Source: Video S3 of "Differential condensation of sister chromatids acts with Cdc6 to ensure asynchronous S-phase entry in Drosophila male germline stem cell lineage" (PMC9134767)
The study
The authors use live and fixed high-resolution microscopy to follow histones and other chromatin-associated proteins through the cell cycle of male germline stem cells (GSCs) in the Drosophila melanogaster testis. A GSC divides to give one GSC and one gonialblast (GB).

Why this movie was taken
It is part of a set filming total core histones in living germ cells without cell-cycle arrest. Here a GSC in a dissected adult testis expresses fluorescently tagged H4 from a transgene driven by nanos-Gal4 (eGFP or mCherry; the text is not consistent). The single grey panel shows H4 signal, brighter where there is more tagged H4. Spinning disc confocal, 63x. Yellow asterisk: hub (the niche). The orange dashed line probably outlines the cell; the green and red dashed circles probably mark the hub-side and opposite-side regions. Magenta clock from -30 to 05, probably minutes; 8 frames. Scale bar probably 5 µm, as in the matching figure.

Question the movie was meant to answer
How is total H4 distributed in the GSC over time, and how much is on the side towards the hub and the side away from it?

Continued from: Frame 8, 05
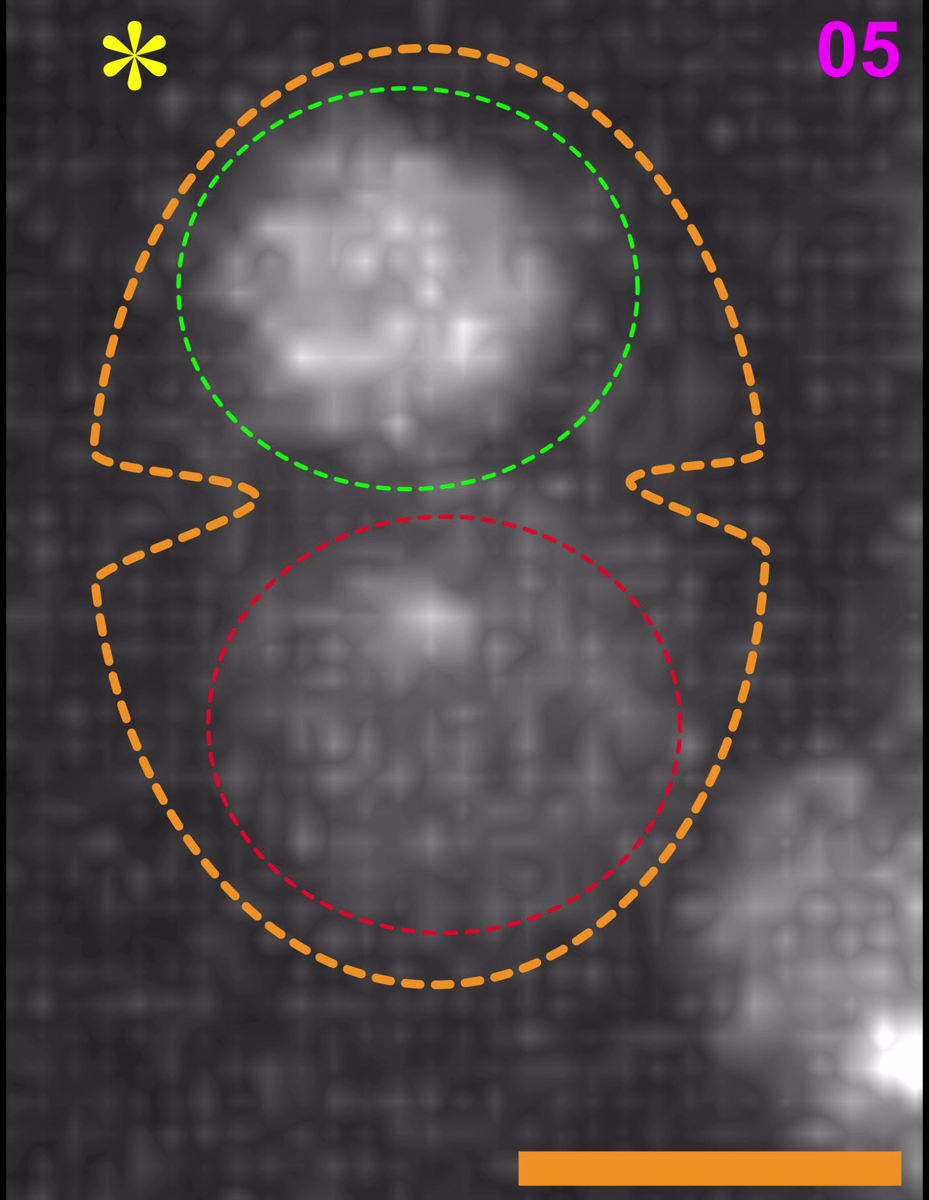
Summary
A male GSC divides with one side against the hub. The daughter that keeps hub contact normally remains a stem cell, and the other becomes a gonialblast. Before division, H4 sits in replicated chromatin, which must condense, align and separate so that each daughter inherits a set.

From -30 to -20 the cell kept nearly all visible H4 in one undivided chromatin mass whose bright regions kept shifting, in late G2 or early prophase. From -15 H4 began to spread outward, and from -10 to 00 dim H4 filled most of the cell while brighter clumps formed, loosened and regathered near the equator without a clear plate. The share of H4 lying more than 3.5 µm from the chromatin centre roughly doubled, from about 16% to over 30%, while the cell's total stayed within about 15%. This is best explained by the nuclear envelope opening, probably between -20 and -10, as the cell passed from prophase to prometaphase. By 05 H4 was split along the hub axis, probably in telophase, with a bright rounded hub-side mass and a dim far-side domain containing one small clump. Anaphase fell between samples.

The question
The movie answers partly. H4 stays mostly in a single chromatin mass until -20, then divides between condensing chromatin and a dispersed pool, and no sister sets can be recognised until 05. At 05 the hub-side region shows about 1.5 to 1.9 times the far-side H4 signal. Two presumed symmetric divisions in the same study give 0.8 to 1.1 by the same measure, and two other GSC movies about 1.1 to 1.2, so this pair is unusually lopsided. That fits more total H4 on the hub-side sister set, perhaps through denser nucleosomes, as the authors' group proposes for sister sets rich in old histone (PMC9640340). However, this is one cell at one late time, and the far-side clump is too small to be a whole sister set, so part of the far chromatin is probably out of focus. The frames show the direction of the difference but cannot establish its true size. Summing signal through depth, normalised to DNA, in many pairs would settle it.

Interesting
1. The daughters differ in form at 05: the hub-side H4 is gathered into a rounded mass with nearly clear cytoplasm around it, while the far side still holds dim, spread H4 and one small clump near the division plane. The GSC side may rebuild its nucleus earlier, or the division axis may be tilted so that the far set lies out of focus. Confidence is low; the short spacing of the two sides favours a tilt or an early stage. Lamin and DNA markers, imaged through depth every minute, would test it.

2. Two separate H4 concentrations, a hub-side patch and a far-side clump, persist from -10 to -05, and only the clump dims. Chromatin regions may condense unevenly before sisters part, or these may be heterochromatin blocks. Confidence is low to moderate. Centromere and pericentromeric labels with phosphorylated H3 would distinguish them.

3. A sizeable part of the tagged H4 disperses through the cell from -10 to 00. Another GSC in the study shows newly made H3 spreading this way while old H3 stays on the chromosomes, so the dispersed H4 may be a recently made pool not yet in nucleosomes. It would add to any hub-side or far-side total without being inherited on DNA. Confidence is moderate. Photobleaching recovery and an envelope marker would separate free histone from blurred chromatin.

